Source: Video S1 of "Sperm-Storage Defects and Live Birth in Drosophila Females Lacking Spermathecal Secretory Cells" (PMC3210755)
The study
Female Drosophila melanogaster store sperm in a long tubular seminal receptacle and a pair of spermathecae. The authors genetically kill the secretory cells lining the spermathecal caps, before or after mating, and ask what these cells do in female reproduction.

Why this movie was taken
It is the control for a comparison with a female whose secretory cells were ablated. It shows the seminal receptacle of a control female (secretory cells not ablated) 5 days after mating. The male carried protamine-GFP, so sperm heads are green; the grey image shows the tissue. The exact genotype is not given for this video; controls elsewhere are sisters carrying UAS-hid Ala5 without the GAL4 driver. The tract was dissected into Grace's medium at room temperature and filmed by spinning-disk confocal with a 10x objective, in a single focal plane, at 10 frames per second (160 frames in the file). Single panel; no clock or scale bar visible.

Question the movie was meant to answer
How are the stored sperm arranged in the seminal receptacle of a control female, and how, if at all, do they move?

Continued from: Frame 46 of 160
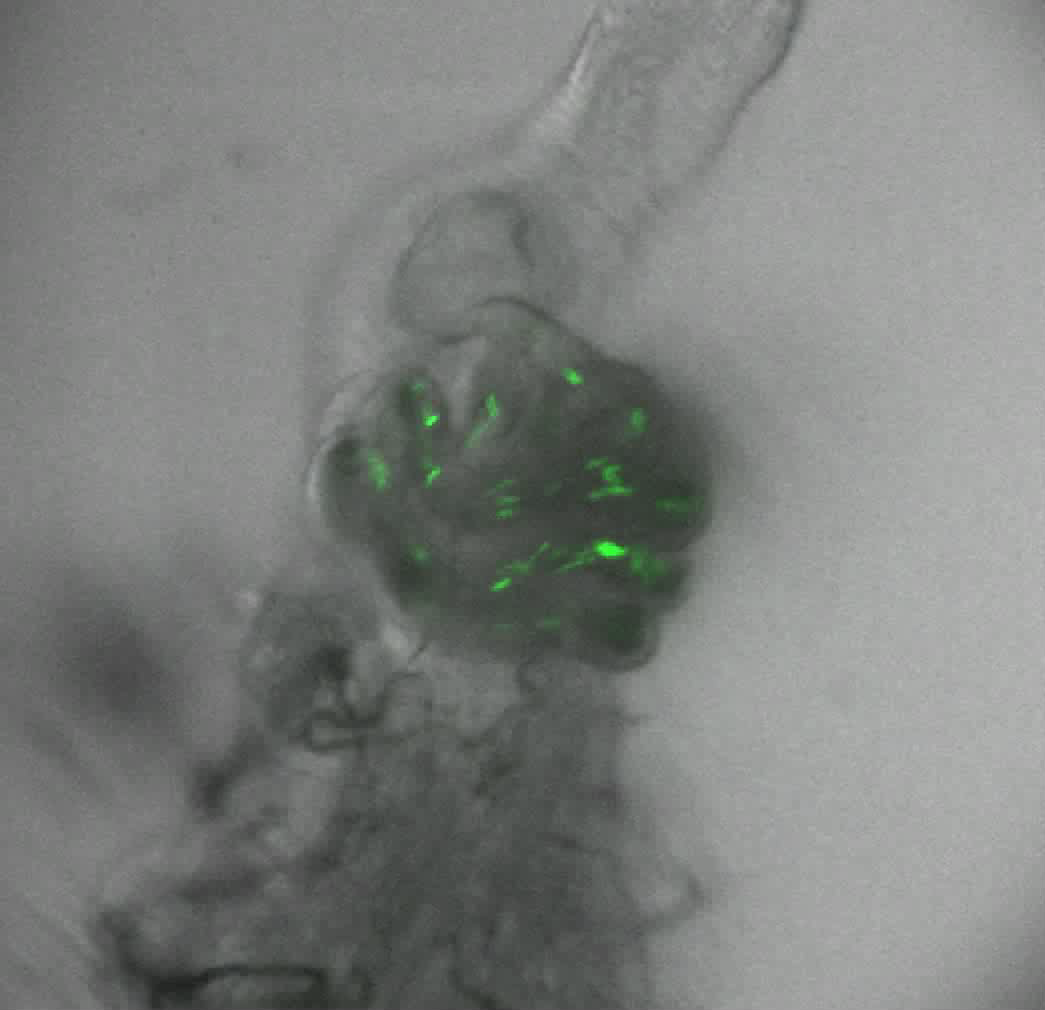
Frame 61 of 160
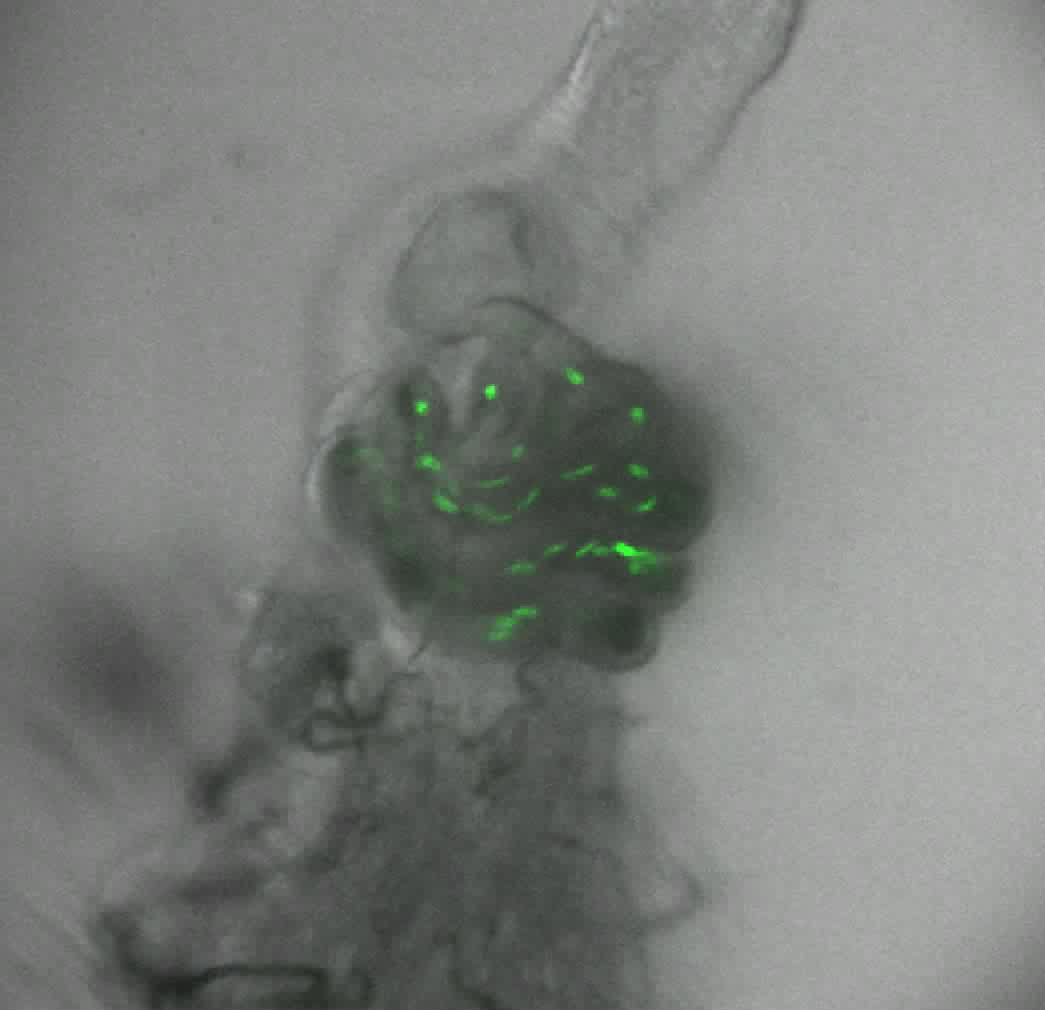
The inner stream's reversal now reaches the inner limb. Middle-loop heads that sat abreast pause near the turn for about 0.6 s, then drift back around it and into the base of the inner limb, ending in a curved line. Heads at the opposite flank spread further outward at first, and only later do some appear to head back, so the switch probably spreads between neighbouring sperm.

Outer-limb heads meanwhile round the bend into the lower loop within about 0.7 s, leaving their limb sparse, and trailing heads there close on the bright, barely advancing group at the flank. In the loop nearest the uterus, heads reappear and move toward the bend, opposite to their last run. Groups that recently reversed together have therefore uncoupled.

One head glides slowly and steadily away from the oviduct side while two compact spots near it stay put. Locally coordinated, reversible tail beating fits this patchwork best; sperm shuttle without visible export.

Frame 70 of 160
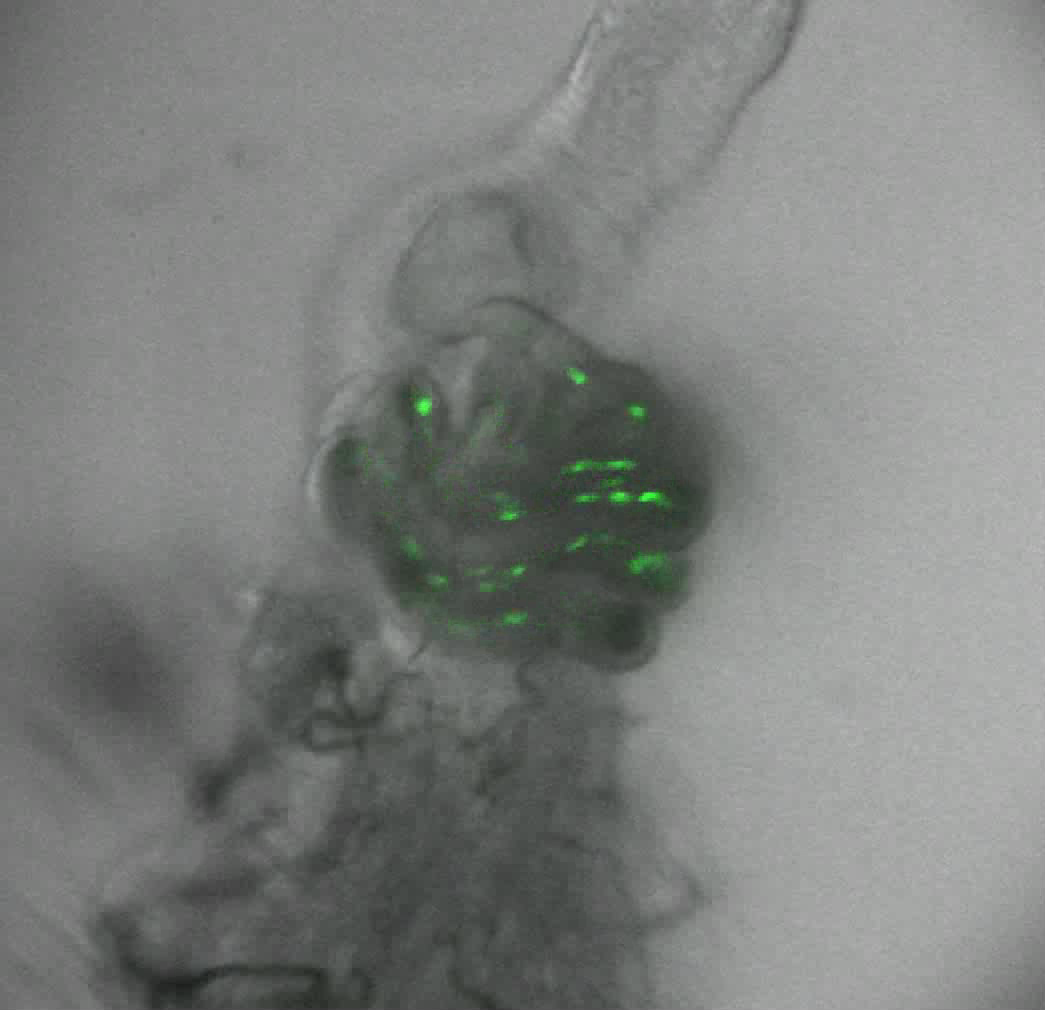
The inner stream's reversal proves brief and incomplete: its sperm part at the inner turn and run opposite ways. Heads past the turn advance steadily toward the opposite flank, where by the end they lie in two parallel files along the middle loop. Those in the inner limb slide back toward the oviduct side and fade, leaving the turn sparse.

The lower loop divides too. Its rear heads pause for about 0.5 s, then some leave for the bend, while a head ahead of them creeps about two head lengths toward the flank. A constriction of the tube could push heads both ways from one point, but two such divergences at nearly the same time more likely mean that neighbouring tails chose different directions. The flank group barely moves, perhaps because its tails are entangled.

Nearest the uterus, the cluster spreads into a line toward the bend. A compact head on the oviduct side glides smoothly inward before fading, probably out of focus. In the outer limb, a pair separates and one head slides down, still in the earlier direction.

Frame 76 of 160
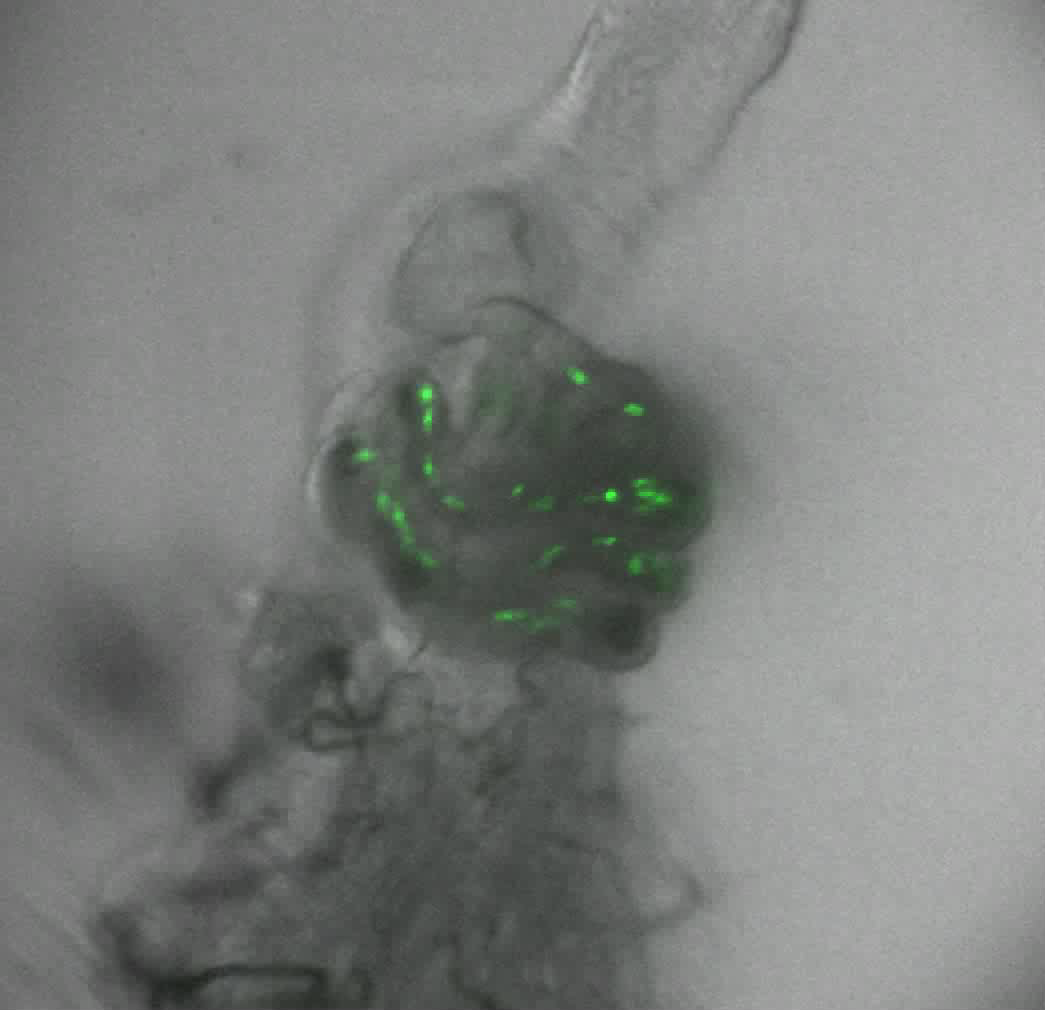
The outer stream has turned again. Sperm that had started back toward the bend now round it and climb the outer limb toward the oviduct side, re-forming a file within 0.6 s. The heads they left behind in the lower loop go the other way, advancing about two head lengths toward the flank, while the compact flank group still barely moves. Recruitment into the stream is therefore patchy, and neighbours are pulling apart.

Middle-loop sperm divide in the same manner. Rear heads drift steadily back to the inner turn, linking with a short file in the inner limb, while the two parallel files ahead converge into a crowded patch at the opposite flank. Those leading sperm probably stall while their tails shuffle them together. The inner file lengthens, but heads entering focus make its direction uncertain.

The compact spots on the oviduct side stay put. Groups dividing in two loops at once again favour local, reversible tail beating. Loss from storage is not evident.

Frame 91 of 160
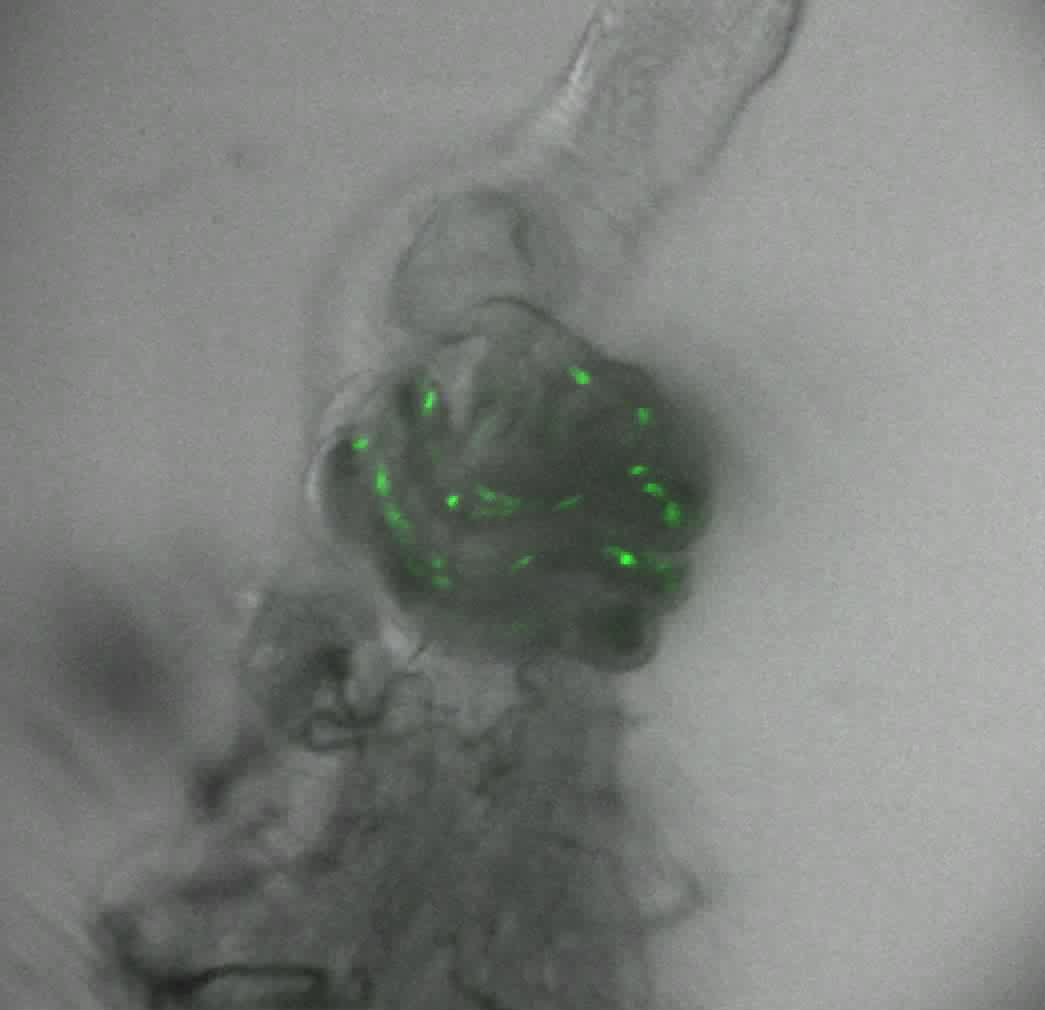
The outer stream keeps its direction for another 1.5 s, but in surges. Outer-limb heads climb toward the oviduct side, leaving the limb sparse after about 0.7 s; others then follow from the bend, re-forming the file. In the lower loop, a head that had been moving toward the flank turns and creeps toward the bend, about two head lengths in 1.3 s. Fast and slow sperm thus share one route, probably through differences in tail thrust or entanglement.

Inner sperm close on their turn from both sides. Middle-loop heads drift back to it, first those at the rear and then others from near the flank, while heads slide down the inner limb, leaving one behind, and regroup at the turn. The crowded patch at the opposite flank loosens into a curved chain, so it was a temporary jam.

In the loop nearest the uterus, a group sprints toward the flank, about five head lengths in 0.4 s, and leaves view. That is a run along the tube, not evidence of release. Convergence and such unequal speeds keep tail beating the likeliest drive.

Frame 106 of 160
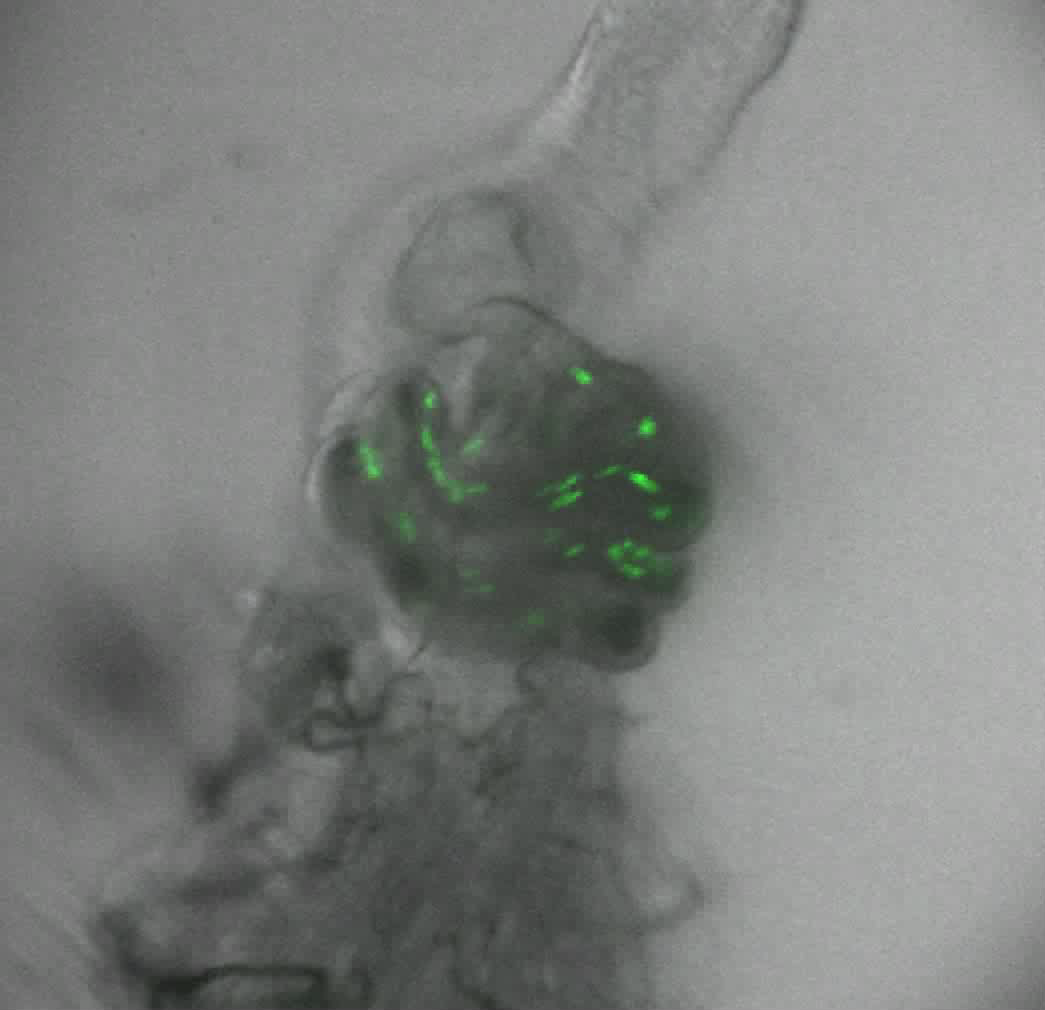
The middle loop has settled into a reversed run: sperm pass from the opposite flank toward the inner turn. Rear heads drift steadily to the turn in the first 0.5 s, and some then enter the base of the inner limb. Heads from the flank chain follow, until for a moment a near-continuous file links flank and inner limb. By the end the inner limb holds a long curved file, but some of its heads have started down toward the turn, against the arrivals, while followers lie side by side in the middle loop. Sperm probably reverse in succession along the tube, as neighbouring tails entrain one another.

The outer stream turns back. Its file fades within 0.5 s, then the uppermost head slides about two head lengths down from the oviduct side and another runs down below it, while one lower-loop head still continues to the bend. The long-lived lower flank group opens into a rosette of distinct heads without leaving, as loosening of tangled tails or new arrivals could produce. The single head at the outer edge barely moves, so a general muscle squeeze remains unlikely.

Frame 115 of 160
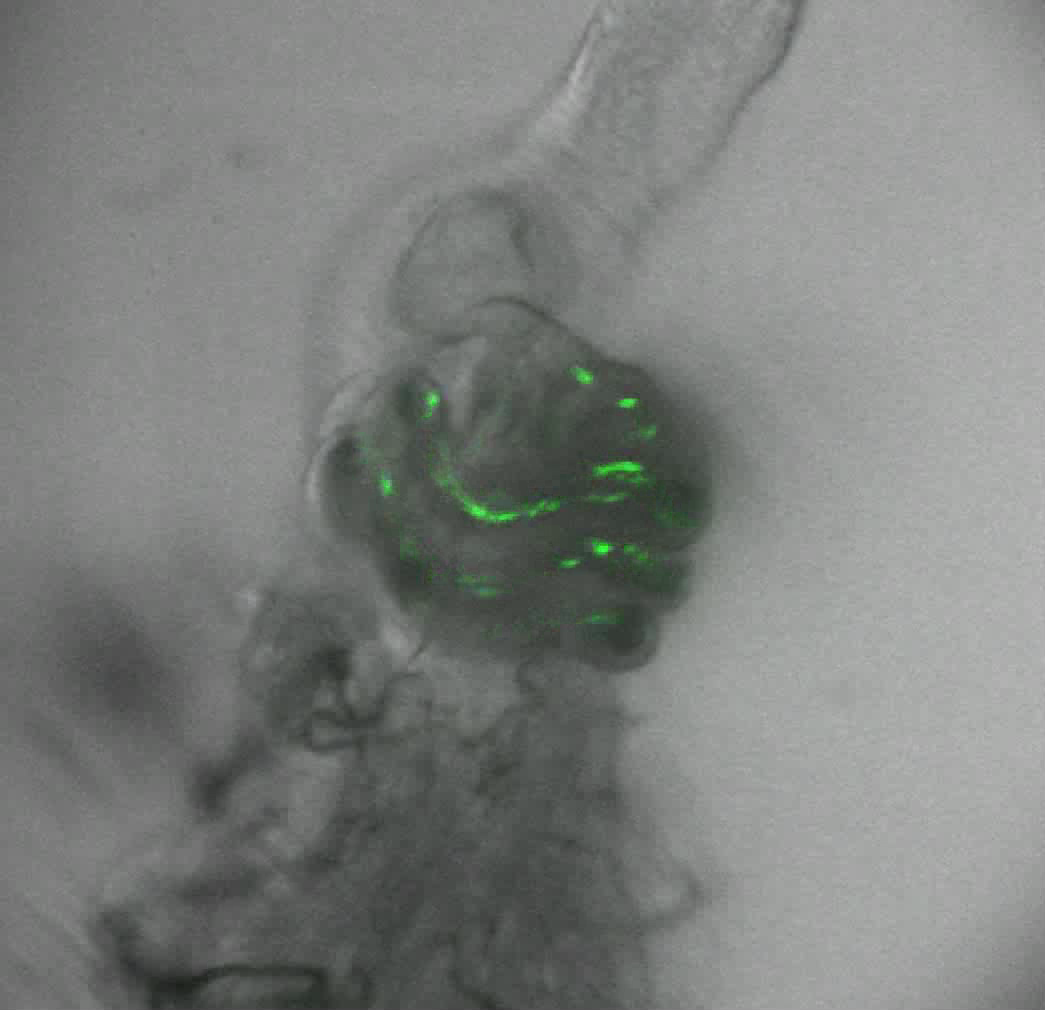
Two groups of inner sperm run into each other at the turn. Paired middle-loop heads glide toward it at about half a head length per 0.1 s, with little slowing, and followers close up behind them. From the other side, the inner-limb file slides down to meet them, until a nearly continuous line traces the curve. The limb above is left with mainly one bright head near the oviduct.

The outer stream now runs clearly downward: heads descend the outer limb and round the bend. Meanwhile the lower-loop rosette tightens, then thins as heads shift toward that same bend. These groups converge too. One bulk flow along either stretch would not produce such meetings, whereas tails beating in different directions could. Faint heads nearest the uterus run toward the flank.

The long-compact spot at the outer edge separates into two heads, one creeping toward the oviduct side, while its other neighbours stay put. Locally reversible tail beating still fits best.

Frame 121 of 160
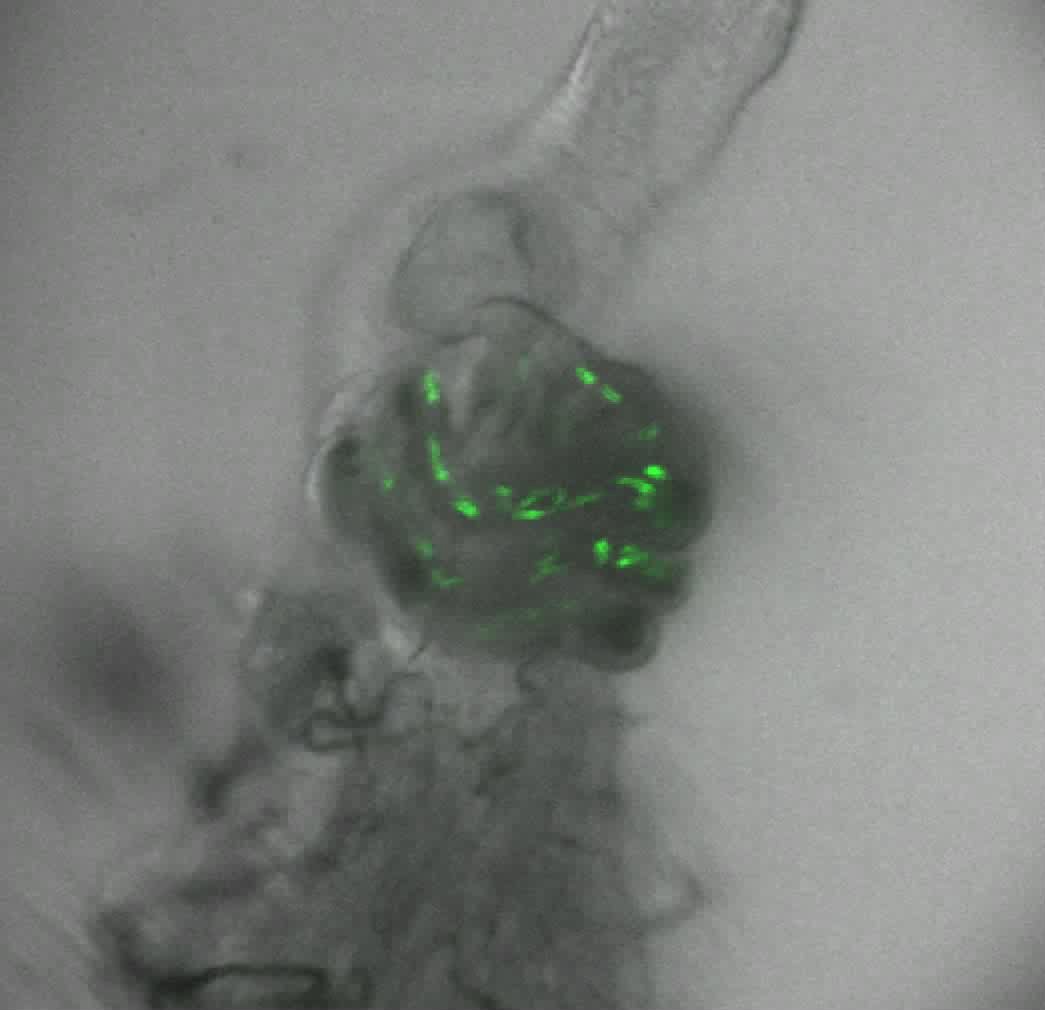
The inner stream now jams where its two groups met. The leading middle-loop heads slide less than a head length around the turn in 0.3 s, then stop. The head just behind draws back about a head length toward the flank, and followers end stacked in a ragged patch, so the obstruction seems to turn some sperm around. Beyond the turn, heads reappear in the inner limb, but their direction is not yet clear.

Farther along, a bright group glides steadily about two head lengths toward the flank. In the outer limb, two heads separate: one runs down by about two head lengths while the other starts up toward the oviduct side. Lower-loop heads approach the bend, then stall. Such converging and parting runs fit sperm that beat in different directions and obstruct one another.

On the oviduct side, one head creeps between two stationary neighbours, showing that propulsion differs cell by cell. No sperm visibly leave storage.

